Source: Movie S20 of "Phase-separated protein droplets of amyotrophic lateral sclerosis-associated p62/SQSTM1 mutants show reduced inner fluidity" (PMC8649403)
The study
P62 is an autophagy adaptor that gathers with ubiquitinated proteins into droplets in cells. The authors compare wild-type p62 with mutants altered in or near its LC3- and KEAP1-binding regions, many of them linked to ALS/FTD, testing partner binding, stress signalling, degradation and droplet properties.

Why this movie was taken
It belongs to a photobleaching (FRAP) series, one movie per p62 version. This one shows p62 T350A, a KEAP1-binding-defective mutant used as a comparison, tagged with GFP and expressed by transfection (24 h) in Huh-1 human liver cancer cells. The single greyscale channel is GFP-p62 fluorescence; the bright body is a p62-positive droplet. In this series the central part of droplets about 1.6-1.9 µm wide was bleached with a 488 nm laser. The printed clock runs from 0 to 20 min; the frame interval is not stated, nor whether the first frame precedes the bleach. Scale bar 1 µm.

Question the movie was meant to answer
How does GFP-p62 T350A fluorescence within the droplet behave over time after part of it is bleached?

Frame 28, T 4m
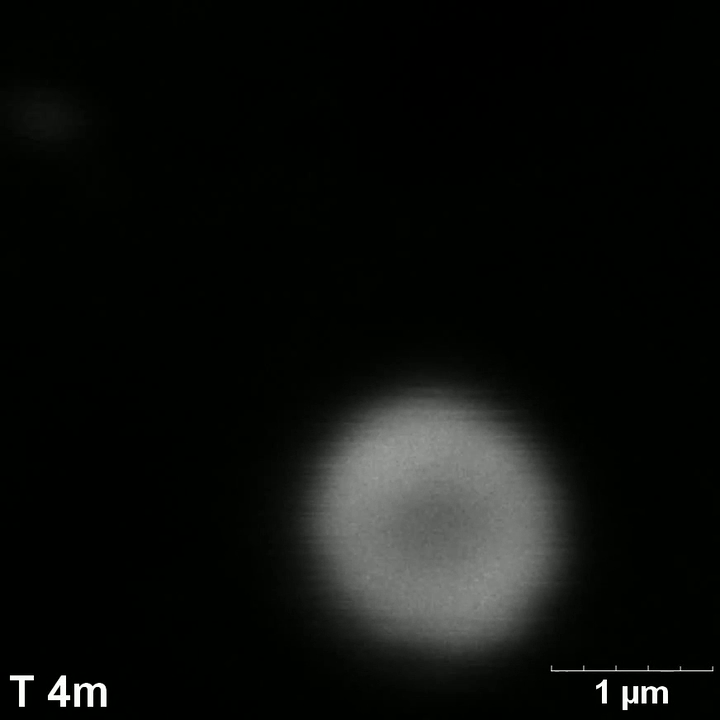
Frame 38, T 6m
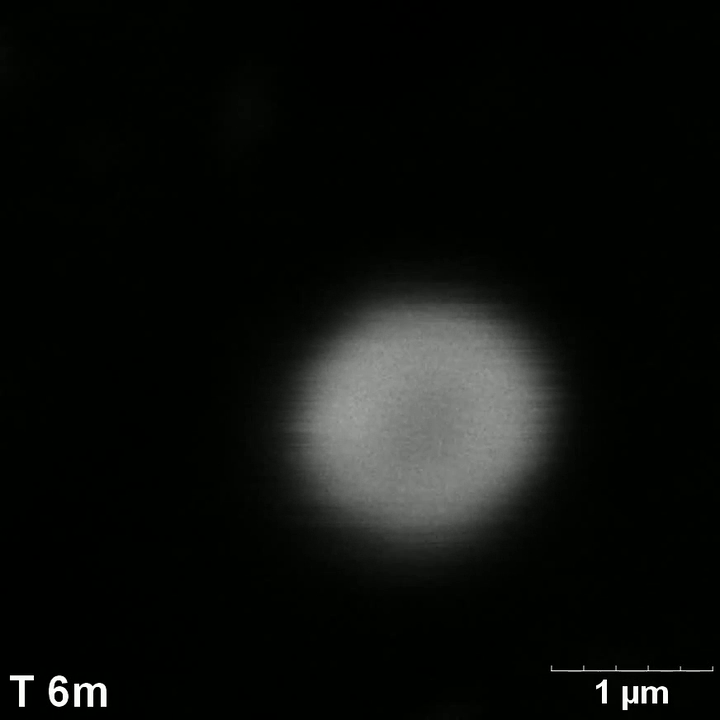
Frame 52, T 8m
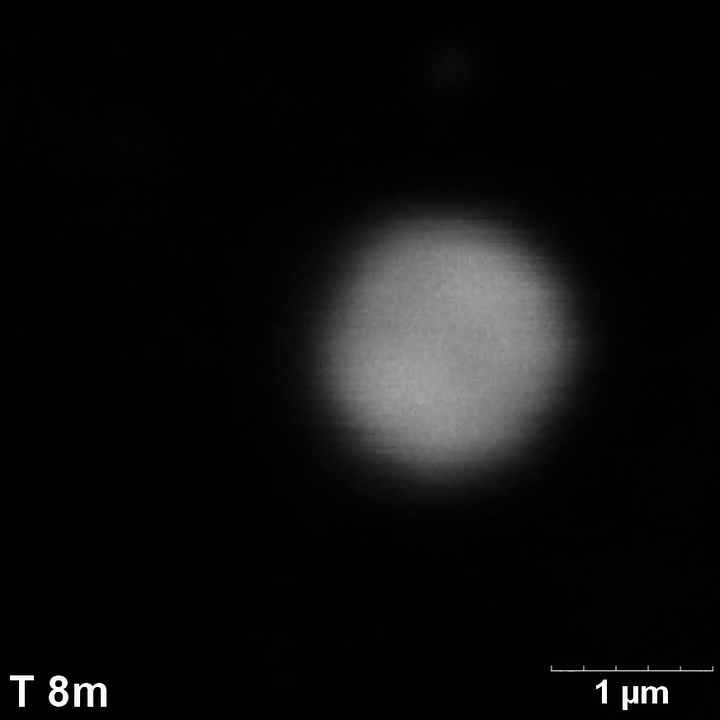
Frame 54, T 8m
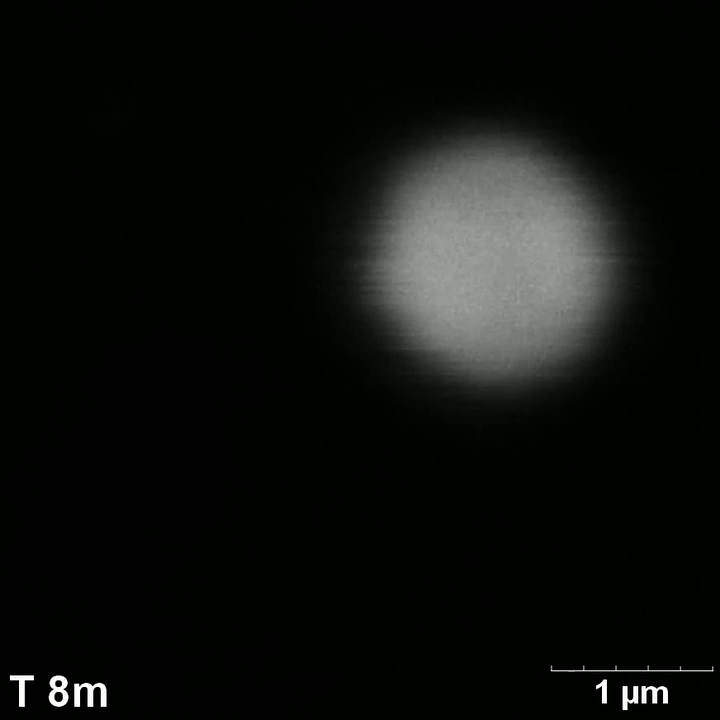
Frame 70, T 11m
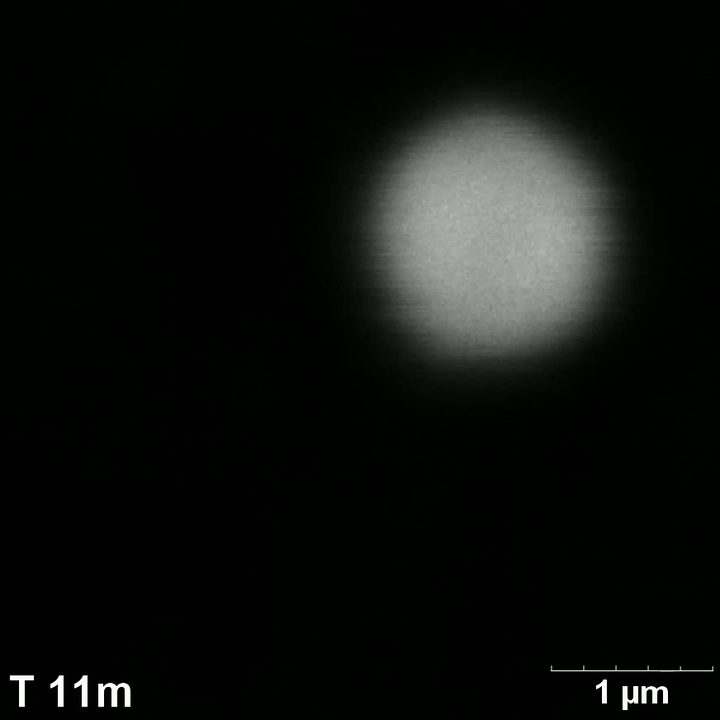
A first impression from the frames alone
The bleach mark changes from a round dip to a band with two brighter flanks, which turn and swing back: the condensate probably rolls and rocks as a body while p62 mixes slowly inside. Seen: the central dip is round until about frame 35. By frame 42 it is a faint upright band between two brighter patches. The patches lie on a diagonal by frames 49-52 and are nearly upright-banded again by frame 54. Diffusion from a central hole should keep the dip round and centred. Inference: a focused beam bleaches a column through depth, and an out-of-plane roll would show that column side-on. Rotation that outpaces internal mixing suits a viscous or gel-like body and would distort any core-recovery curve measured in this window. Contrast is low, and uneven surface exchange could also make two lobes.

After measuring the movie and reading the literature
Bleached p62 droplet seems to roll before mixing
In one of six p62 droplets examined, the round dark mark left by bleaching turned into a dark band between two bright patches about six minutes later, best explained by the droplet rolling partly or fully onto its side inside the cell before its contents had mixed.

This rests on one droplet and one event, in 1 of 6 photobleaching movies measured; none of the five others shows a comparable change, and four were not opened. The decisive test, imaging in depth, is impossible on a single-plane movie.

What is seen is solid. The bleached hole filled slowly and was nearly round at f34. Over the next four distinct images, about 20 s apart, it became a crescent and then a band between two bright patches. The two-lobe signal rose from 1.6% to 8.8%, against a late baseline of 2.5 +/- 0.6% and a three-lobe term of 0.7%. Its axis then turned to 54 deg by f52 and was near horizontal at f54. That last step is one jump, equally a large forward turn, so rocking is not shown.

The explanation is inferred. Mixing erases a pattern and in-plane turning only re-points it; neither makes one grow. A beam bleaches a column through depth, and tipping the droplet shows that column as a band. In a model matched to the dip before the event, tipping a round column 75-90 deg gives 8.5-9.2% lobes and core/ring 0.97-1.01, against 8.8% and 0.99 in the movie. An oval column reaches similar lobes at 45-60 deg, with a poorer core/ring match, so I claim only 45-90 deg. Shifting the focal height gives no rise for round or oval bleaches.

Several measurements cut the other way. Total light steps up 11% just at the onset. The droplet outline follows the lobes at f42-48 but not by f54-56, so internal flow with deformation, which I did not model, remains the main rival. The link between axis change and droplet movement is weak. The core brightened more steeply than tipping alone predicts, though recovery was also under way.

Nothing here shows a gel, since a viscous liquid drop could also turn almost rigidly, and nothing links the event to T350A or to a cause. If the roll is real, turning was faster than mixing, which takes minutes. It would distort the middle of this recovery curve, but half-recovery came before it and the plateau long after, so the published measures should hardly change.

Source Figs 6, 7, S3, S4 and S5 and the passages read do not mention rotation. The nearest known work, PMC12262706, already shows whole-body rotation of FUS condensates in vitro and warns about FRAP. What is left as new is one candidate in-cell case. Next test: fast z-stacks after an off-centre or half bleach.

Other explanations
1. Height/focus shift plus in-plane turning: about 6%. For: 11% light step at f34-36. Against: in the model a shift alone keeps or lowers the two-lobe amplitude, for round and oval, straight and conical bleaches.
2. Internal flow or shear with droplet deformation: about 14%. For: aspect ratio about 1.1-1.13, outline axis close to the lobe axis at f42-48, and different afterwards (so the outline does not simply turn with the lobes, as a fixed-shape body turning in plane would). Against: a full band with two opposed lobes and low m=3 is what simple tipping predicts. Not modelled.
3. Uneven surface exchange or attached bright bodies: about 3%. Against: no matching rise in total, lobes are inside the droplet and fade together.
4. Noise, centring, scanning or compression artefact: about 2%. Against: 6-8% versus 2.5% baseline; stable to centring error. A small scan contribution at f54-80 (axis along image x) is not excluded.

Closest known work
Nearest: PMC12262706 (opened passages): untethered FUS condensates in vitro rotate and translate as whole bodies (up to about 73 deg, by internal microspheres); this biases diffusion measurements and the authors warn about FRAP. They note many condensates in vivo are anchored. Same: rotation as a unit confounding mobility. Left as new: one candidate case in a living cell, for p62, read from its own bleach mark.
PMC7782522 (opened passages): same group, GFP-p62 bodies in Huh-1 recover slowly (9.2 min), called gels; no rotation in the passages returned.
PMC9758202 (opened passages): half-bleach test of internal mixing; no body rotation found.
PMC11864674 (opened passages): authors' commentary; no rotation.
PMC8580480 (not opened, abstract): spatial FRAP theory.

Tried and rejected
- Fusion: total light flat over f36-42.
- In-plane turning of the original uneven hole: amplitude fell to 1.6% then rose over five-fold.
- Height shift alone: modelled, does not raise the lobes.
- Centring error: +/-6 px.
- Fixed 90 deg angle: withdrawn, an oval bleach fits lower angles.
- Rocking: withdrawn, one ambiguous jump.
- Mutant effect: untestable with one droplet per version; this is also the smallest (radius about 0.72 um versus 0.97-1.15 um).
- Distortion of t50 and mobile fraction: in this movie half-recovery (core about 95) falls at f27-28, before the roll, and the plateau long after it, so little effect expected.

